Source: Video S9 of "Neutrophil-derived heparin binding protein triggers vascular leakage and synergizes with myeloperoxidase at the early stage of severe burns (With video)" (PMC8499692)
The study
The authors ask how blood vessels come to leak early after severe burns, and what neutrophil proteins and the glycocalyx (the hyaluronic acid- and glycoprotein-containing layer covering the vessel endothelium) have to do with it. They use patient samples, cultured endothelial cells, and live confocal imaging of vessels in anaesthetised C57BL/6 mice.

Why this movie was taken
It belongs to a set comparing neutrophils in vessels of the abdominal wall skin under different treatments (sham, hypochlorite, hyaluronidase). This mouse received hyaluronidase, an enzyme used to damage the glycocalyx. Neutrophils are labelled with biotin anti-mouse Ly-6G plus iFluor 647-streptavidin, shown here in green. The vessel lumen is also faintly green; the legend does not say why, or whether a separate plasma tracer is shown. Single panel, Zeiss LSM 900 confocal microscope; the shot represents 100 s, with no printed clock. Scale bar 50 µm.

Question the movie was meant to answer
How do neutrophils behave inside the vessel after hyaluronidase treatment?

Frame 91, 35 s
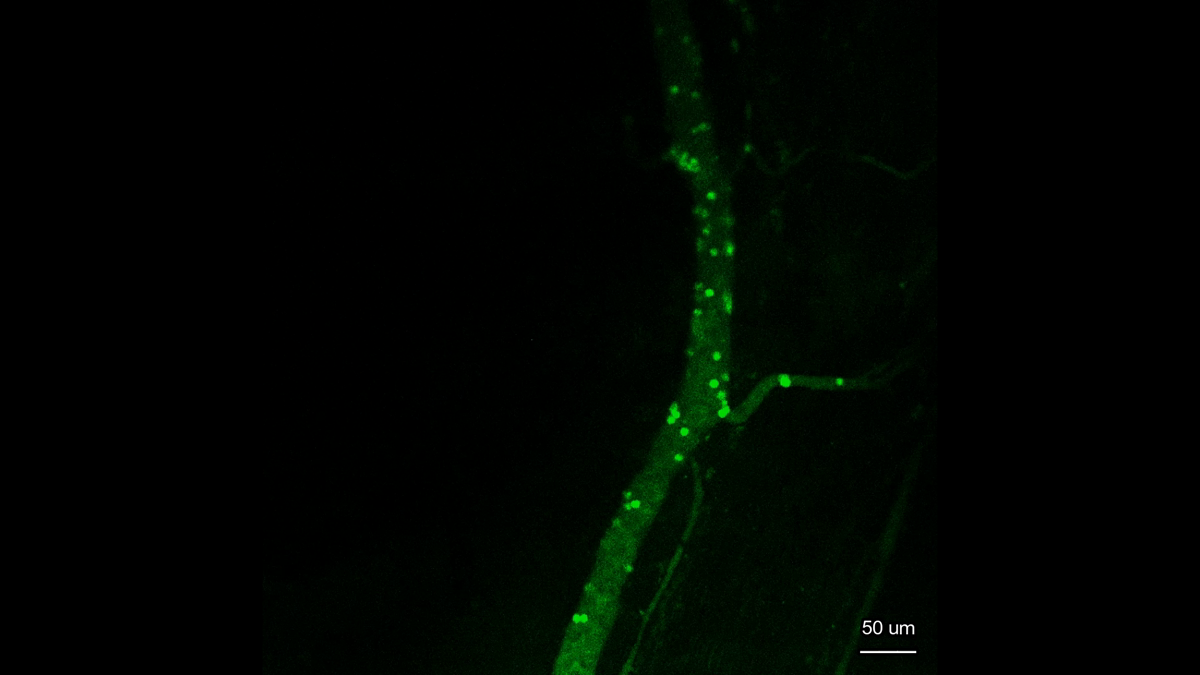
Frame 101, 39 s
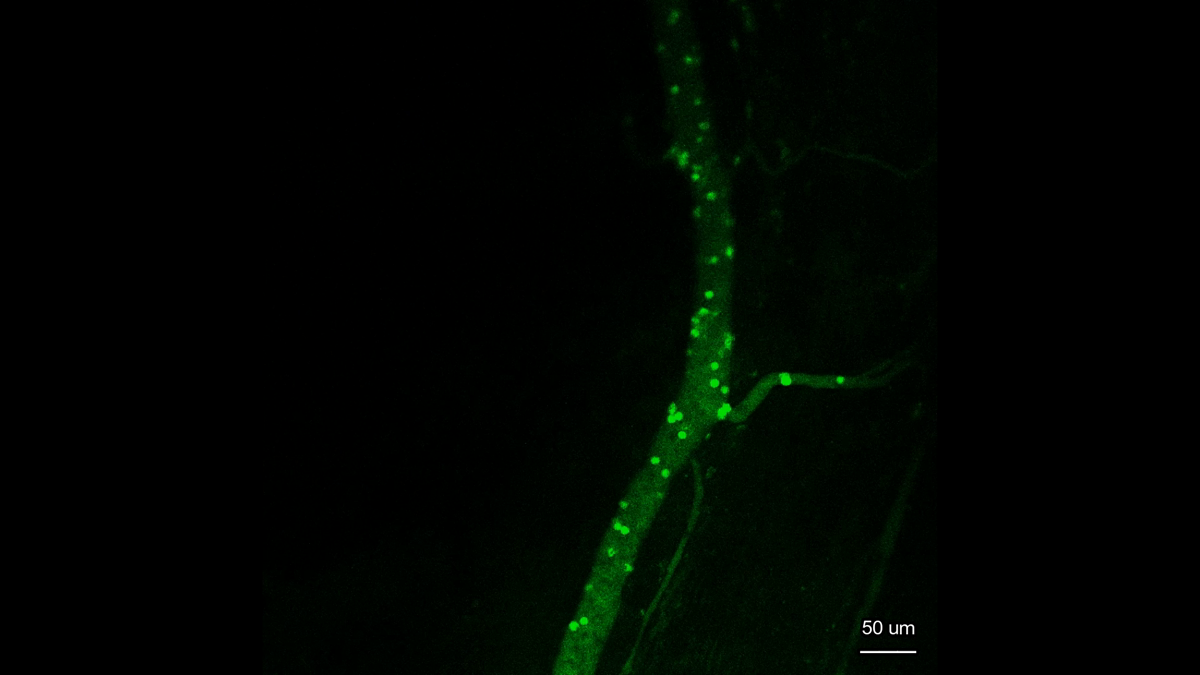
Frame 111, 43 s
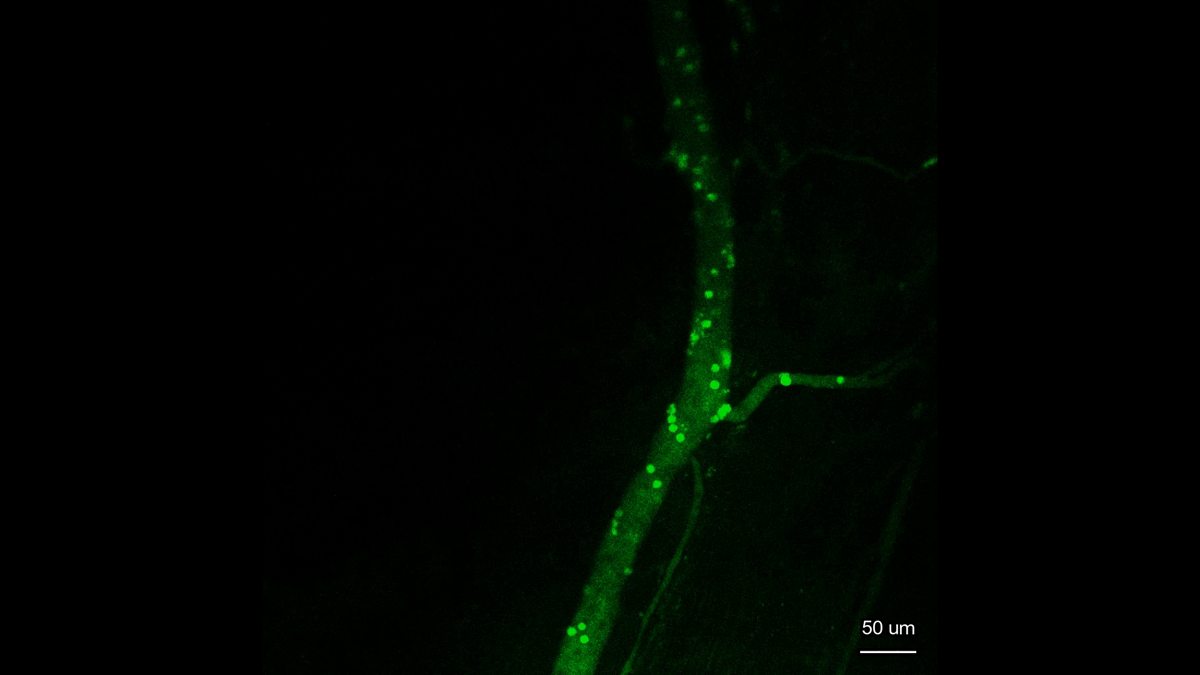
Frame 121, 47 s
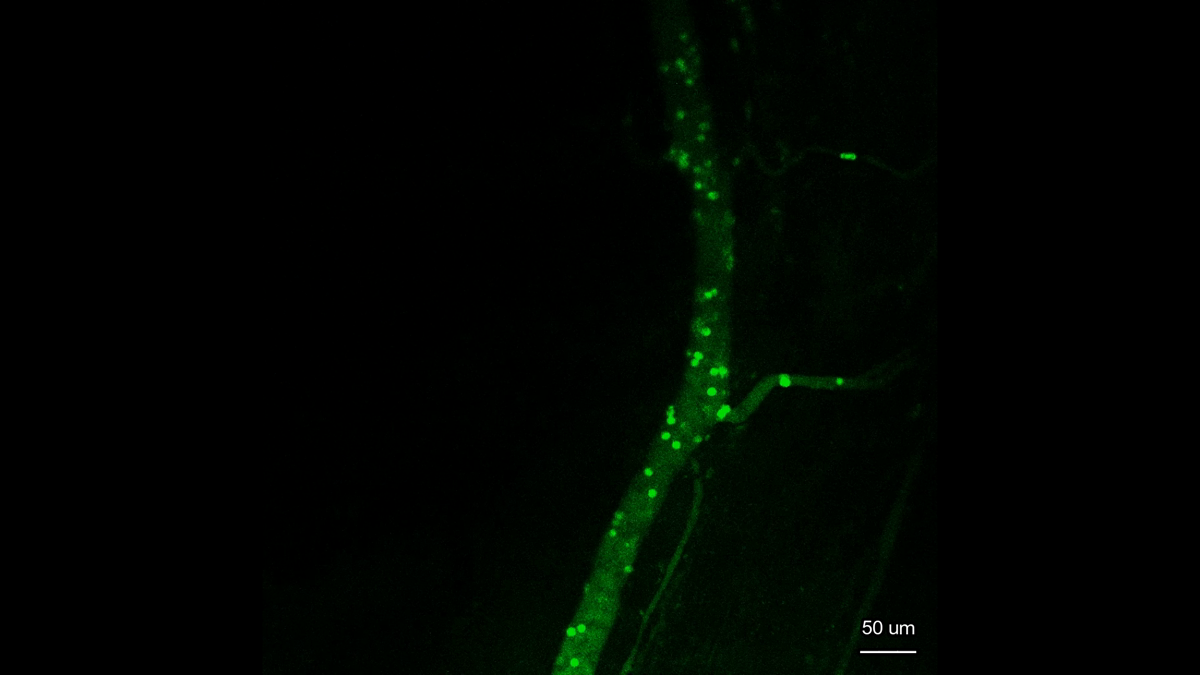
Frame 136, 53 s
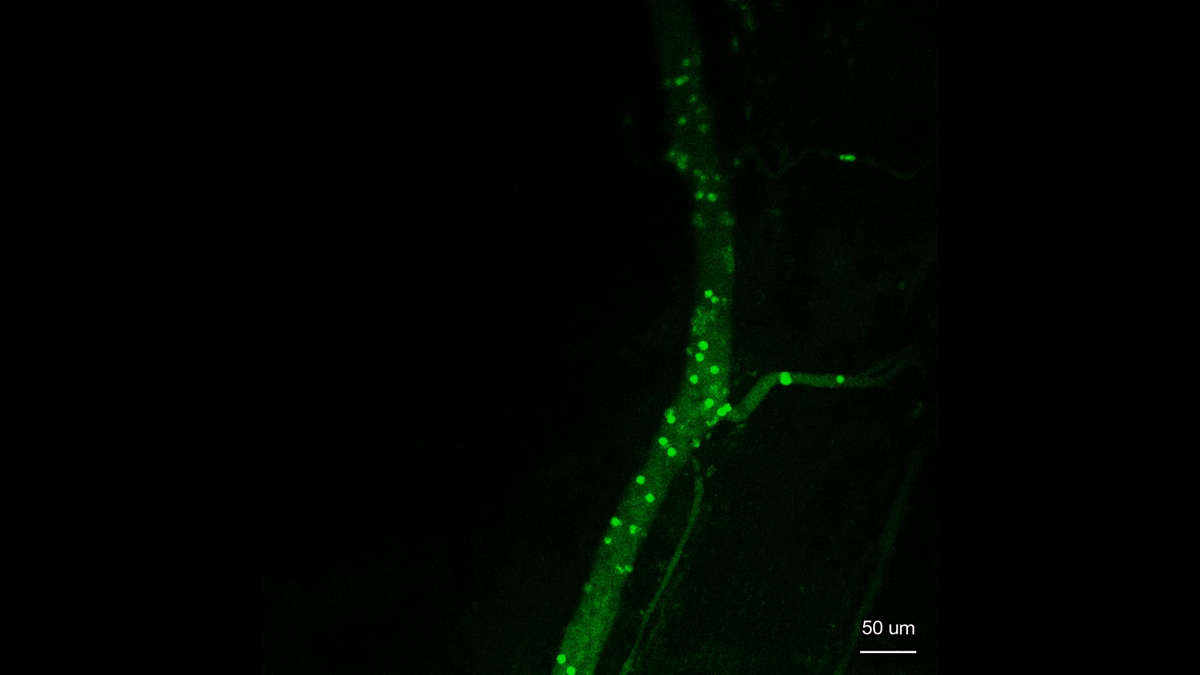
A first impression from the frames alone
A neutrophil shifts at the capillary outlet, then seconds later another sweeps in and lodges: possible unplugging and replugging. The notes record both events but do not connect them. Around 37-39 s a long-stationary neutrophil at the venule end of this capillary moves ~12 µm toward the venule and stops. By 43 s a new neutrophil has entered the far end, by 45 s it has run ~80 µm, and then it nearly stops until the end. Leukocyte plugs are known to stall capillary flow. The order fits partial release of an outlet plug, a brief return of flow, and a new stall as a second cell lodges. The causal link is inferred from a single sequence and could be coincidence.

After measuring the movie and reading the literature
Stalled skin capillary moves briefly, then stalls again
In one capillary of one hyaluronidase-treated mouse, the contents stood almost still behind a lodged neutrophil, shifted as that cell slipped toward the exit, and came nearly to rest again once a second neutrophil had lodged, but what caused each change is untested.

The evidence is one sequence in one traced capillary of one hyaluronidase movie. The tests that would show cause, namely faster red-cell or dextran flow, a view of the capillary's inlet and counts over many capillaries, cannot be run on it, and some of the measurements that could be run went against the proposed cause.

Fine capillaries are about as wide as a neutrophil, so one lodged cell can stop flow. The first reader proposed that a neutrophil's slip at the outlet let a second one in, which then re-blocked the vessel. The cell movements are real. The first cell sat about 33 um from the venule for 35 s, moved about 13 um toward it by 37 s and stayed there. A second appeared at the far end at 41 s, ran about 80 um between 43 and 45 s and then almost stopped. One tracing passes through both.

The faint lumen glow shows whether the contents moved too. Before 33 s a dark gap and a bright patch only crept. Near the first cell's shift they vanished, and the fine pattern, stable until then (correlation 0.76-0.96), scrambled from 37 to 43 s (0.56 to -0.02). From 47 s, 8-s averages again show little movement. This supports stall, motion and stall.

Several results limit that. The downstream pattern did not scramble during the second cell's fast run (0.67; 0.87 and 0.41 in stricter windows), and part of it is fixed background. The lumen moved one image before the first cell did. At about that time the venule image changed more than at any other step, though barely, and some venule steps were slightly long. A pressure change that moved everything is therefore about as likely as plug release. Seen: the positions and the lumen change. Untested: that either neutrophil caused a stall, that the first one's slip admitted the second, and any effect of hyaluronidase.

The HOCl movie has one elongated neutrophil lodged in a fine capillary, with a small step but no second cell sweeping in; the sham movie shows no clear example in 20 images. The full sequence repeats in 0 of 2.

The source paper's text passages, Figure 5 and supplement legends report wall adhesion only. Repeated capillary stalls, with neutrophils suggested for the longer ones, are known in brain (PMC10495839), and stalling has been linked to glycocalyx extent there. What is left as new is a skin example with both cells and the lumen visible through one cycle.

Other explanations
1) A pressure or inflow change moved both cells, which were passengers: about 45%, as likely as plug control. For: lumen motion precedes cell 1; frame difference in the mid-venule box was the largest of 51 steps at 35-37 s (12.7; next 12.5 and 12.4), and the side-branch box had its second-largest value (8.6) at 33-35 s; matched-cell steps in the venule were 3.2 px at 33-35 s, 2.8 at 39-41 s and 3.2 at 41-43 s against about 2.2 usual. Against: 2.0-2.2 px at 35-39 s; similar or larger values (up to 4.1) occur at other times; crowded matching is weak.
2) Coincidence of two cell movements: about 10%. Same lumen and lumen change argue against it; a single event cannot exclude it.
3) Stage or focus jump: about 3%. A 1.7 px vertical shift does occur at 33-35 s, but similar shifts occur elsewhere without such events, and a 15 px or 90 px move along the capillary is far larger.
4) Cell 1 sat at a junction with a short segment from above near (748,110): possible, about 20%, overlaps with the others.
5) Crawling: excluded for cell 2's run by its speed; possible for the later slow stretch.
6) Hyaluronidase as cause: cannot tell (1 movie; an HOCl mouse also has a lodged cell).

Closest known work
Nearest opened: PMC10495839 (passages): stalls in mouse cortical capillaries, most under 8 s, a subset stalling repeatedly, adherent neutrophils suggested for longer stalls. Same: stall, resumption, re-stall. What is left as new: a skin capillary in which two labelled neutrophils and the lumen are seen through one such cycle.
PMC12340613 (passages): capillaries that stall several times; brain, oxygen.
PMC8962364 (passages): leukocyte plugging and glycocalyx extent linked to capillary stalling in brain, citing Yoon 2022; pericyte loss, not hyaluronidase.
PMC11710454 (abstract opening only): neutrophils obstruct about 2% of cortical capillaries in Alzheimer's-model mice.
PMC7220926 (abstract opening only): a first neutrophil raises hydraulic resistance and affects the next one's path.
PMC8370003 and PMC6501506 (titles only, from a check's reference list) could not be opened; the first, on dynamic stalls and neutrophil traffic jams, may be closer. 10 searches found no skin, burn or hyaluronidase example of this sequence.

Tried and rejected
- Tracking gap and patch after 39 s: no reliable feature, so no flow speed is given for 37-43 s.
- Strict lag correlation per frame: mixed results, reported above; block averages used for the second stall.
- Upstream values of 0.95-1.0 after 45 s in a check: contaminated by the bright cell, not used.
- Half-maximum length of cell 2 is 13 um at first, then 9-10 um and 17 um as the profile splits into two lobes; not used as a measure of deformation.
- Venule cell matching: crowded, weak; the lower-right detections are probably scale-bar text.
- S8 appears to repeat: the lodged cell's positions (654 to 664 px) recur after a jump, so its 80 s may hold only about 40 s of independent data.

